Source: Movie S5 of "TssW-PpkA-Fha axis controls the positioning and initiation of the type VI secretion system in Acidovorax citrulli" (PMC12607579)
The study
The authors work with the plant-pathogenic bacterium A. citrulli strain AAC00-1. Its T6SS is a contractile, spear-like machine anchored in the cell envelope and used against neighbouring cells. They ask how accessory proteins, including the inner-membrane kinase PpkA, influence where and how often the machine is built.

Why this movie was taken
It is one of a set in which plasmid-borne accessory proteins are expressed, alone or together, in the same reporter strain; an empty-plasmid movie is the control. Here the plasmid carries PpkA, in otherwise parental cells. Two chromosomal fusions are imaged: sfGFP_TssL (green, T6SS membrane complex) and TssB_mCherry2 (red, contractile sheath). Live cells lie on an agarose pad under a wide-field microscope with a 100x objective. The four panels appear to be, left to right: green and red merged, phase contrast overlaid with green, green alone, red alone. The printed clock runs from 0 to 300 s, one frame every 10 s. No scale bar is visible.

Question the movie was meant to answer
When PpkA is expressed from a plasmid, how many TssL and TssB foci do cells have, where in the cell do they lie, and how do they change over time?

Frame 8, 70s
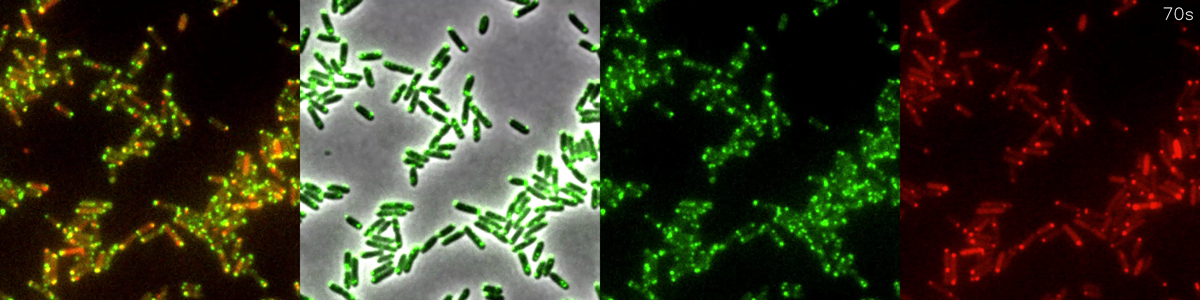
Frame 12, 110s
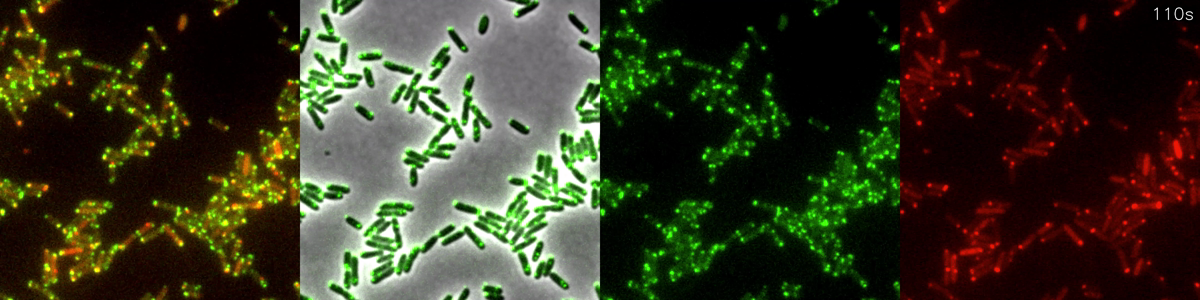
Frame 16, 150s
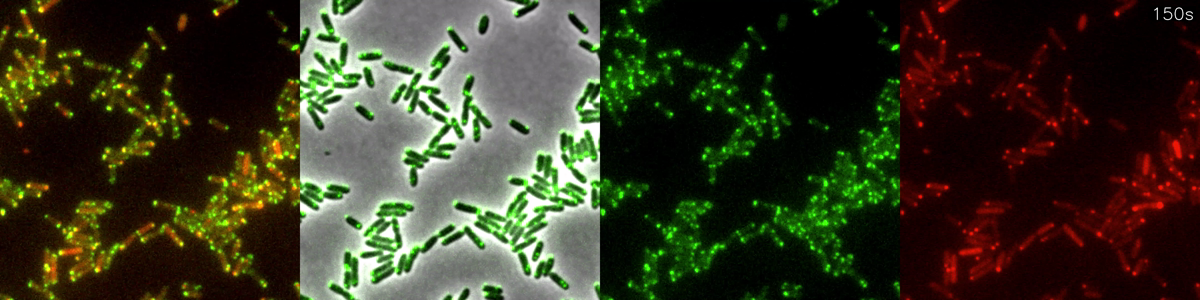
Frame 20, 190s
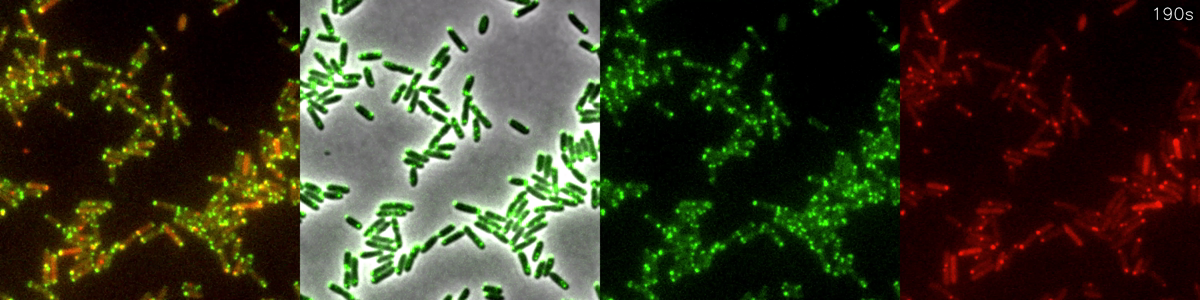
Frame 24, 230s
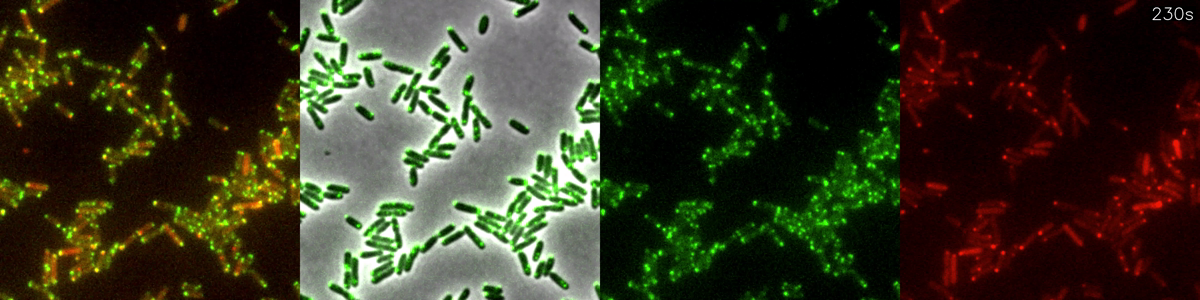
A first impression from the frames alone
One polar TssL anchor appears to serve successive TssB assemblies, with slow loss and fast rebuilding. Seen: in the isolated rod, polar TssB fades over about 70 s (60-130 s), is absent at 140-170 s, returns to the same pole within one interval at 180 s, and is weakening again by 290-300 s. TssL stays at that pole. The projecting rod gains TssB at 40 s, loses it slowly by about 210 s and regains it at 220 s. Established: sheaths assemble on membrane complexes, and repeated use of one site is known in P. aeruginosa. Inference: the empty anchor passes through a lag before reuse. The isolated rod touches no neighbour, so at least one cycle does not need visible cell contact. The slow fade is unlike quick sheath clearance and could mean slow ClpV recycling or a stalled sheath.

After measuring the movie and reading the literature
Same T6SS anchor rebuilds its sheath after loss
In two bacteria, an anchor spot of a secretion machine at the cell tip lost its spring-like sheath over one to three minutes and gained a new one at the same spot within 10-20 seconds; about one anchor in seven in this movie is used twice in five minutes, and control strains do the same.

The type VI secretion system builds a sheath on a membrane anchor, contracts it to fire, and dismantles it for reuse. The first reader saw two rods in which the anchor protein TssL stayed at one pole while the sheath protein TssB faded slowly, vanished and came back quickly. The decisive tests of mechanism, a ClpV label, faster frames and super-resolution, cannot be run on this movie.

The observation holds in 2 of 2 rods. In the isolated rod, TssB reached body level by 140-170 s, returned at 180-190 s and weakened again; its first fade began earlier than described. In the projecting rod it rose at 40-50 s, reached body level at 210 s and rose again at 220 s. TssL never left, drift was under 0.2 px, and TssB returned to within about 1 px in the isolated rod. The cell body dimmed at each observed gain, so focus shift does not explain it. Bleaching or display scaling does affect slow trends.

Is it general? Two clear TssB episodes occurred at 24 of 174 separated, stable TssL foci with PpkA, and at 8-22% in the control panels. Reuse is only slightly above what random placement of episodes would give (25 vs 18, range 13-23), and not beyond it in wild type or empty plasmid, so no site memory is shown. Loss was slower than gain in 26 of 45 complete PpkA episodes, faster in 10, tied in 9; only 14 of 45 took a minute or more. Over all sites, sharp losses are as common as sharp gains. Slow fading is thus one common outcome, not a rule.

PpkA did not change dwell time against empty plasmid (z 0.7-1.2), while the same detector recovered the paper's longer persistence without TssW (100 vs 190 s, z 4.4). The fade and refill are therefore not a demonstrated PpkA effect.

The best reading is ordinary cycling at a long-lived site. Contraction, ClpV recycling and identity of the complex are inferred; several complexes could share one spot. One cell shows a cycle with no visible contact; that is a single case.

The paper plots TssB persistence for wild type and the tssW mutant (Fig 2D) but for PpkA shows only number and position (Fig 6; Supplementary Fig 5). I found no mention of repeated use of one TssL site. In P. aeruginosa, several sheath rounds at one site with 123 s disassembly are published, and Francisella sheaths also take 2-3 min to dissolve. The finding is real but ordinary; what remains is the direct TssL record in this species.

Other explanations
1) Two or more TssL complexes within one unresolved polar spot, used in turn (about 30%; compatible with cycling, replaces only 'one anchor'). For: diffraction limit; PpkA makes more, polar TssL foci (Fig 6C). Against: stable TssL centre, TssB returns within about 1 px. Not separable here.
2) Focus, tilt, bleaching or display scaling (<5%). For: background rises and red total falls. Against: steady TssL and spot width, abrupt return, body dips at gains.
3) Stalled sheath or ClpV slowed by PpkA (about 10%). For: slow fade in both rods. Against: dwell in PpkA not different from empty plasmid (z 0.7-1.2) or WT (z 0.7-1.3). One field each, so a small effect is not excluded.
4) Trigger from a neighbour (<10% for the isolated rod). It touches no cell in phase, but this is 1 cell; diffusible signals cannot be excluded.

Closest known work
Nearest: PMC6657622 (opened by keyword). P. aeruginosa; several rounds of TssB sheath assembly-contraction at the same site; one round 144+-24 s, disassembly 123+-24 s; repeated assembly at one location in delta-pppA (PpkA/PppA axis). Same: same-site reuse and slow loss. Differs: species, contact-driven system, TssK rather than TssL as site marker. Left as new: only the direct TssL-TssB record and gap lengths in A. citrulli.
PMC4632598 (opened by keyword): V. cholerae assembly 20-30 s, ClpV disassembly over tens of seconds, successive rounds.
PMC5481754 (opened by keyword): Francisella polar sheaths, disassembly about 2-3 min, cell signal conserved.
PMC10618060 (opened by keyword): Serratia; cycles over minutes, firing site varies, TssB to TssL foci 1:2.7, so empty anchors are common.
PMC11323562 (opened by keyword): repeated H1-T6SS assembly between P. aeruginosa sisters.
PMC4604203 (opened by keyword): no passage on reuse found.

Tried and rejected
PpkA-specific slowing of sheath loss: vs empty plasmid z 0.7-1.2; vs PpkA+TssW z 1.2-2.2, threshold-dependent: not supported.
Site memory: reuse exceeds random allocation in 6 of 9 panels but not WT (29 vs 23.6, 18-30), empty plasmid (41 vs 33.7, 27-41) or S2 row 4 (10 vs 7.5, 4-11); null ignores cell-to-cell activity: not claimed. The count here is 25 for PpkA and 18 for PpkA+TssW, against 24 and 17 in a check, because episode lengths are filtered before pairing.
Slow loss as a general rule: not significant in 5 of 9 panels; no step asymmetry; time-reversed averages look alike, though selected for sharp edges; threshold half-time median only 30 s in PpkA.
TssL dimming as TssB arrives (98 -> 70 in the isolated rod at 180-190 s): PpkA anchors -5.8+-1.5 vs -3.5+-0.6 at random times, clear only in WT, absent in the projecting rod: not pursued.
Off-anchor rate is a weak null since sheaths are expected at anchors; it only checks the detector.
No open paper with labelled TssL/TssM through several sheath cycles was found in the searches.

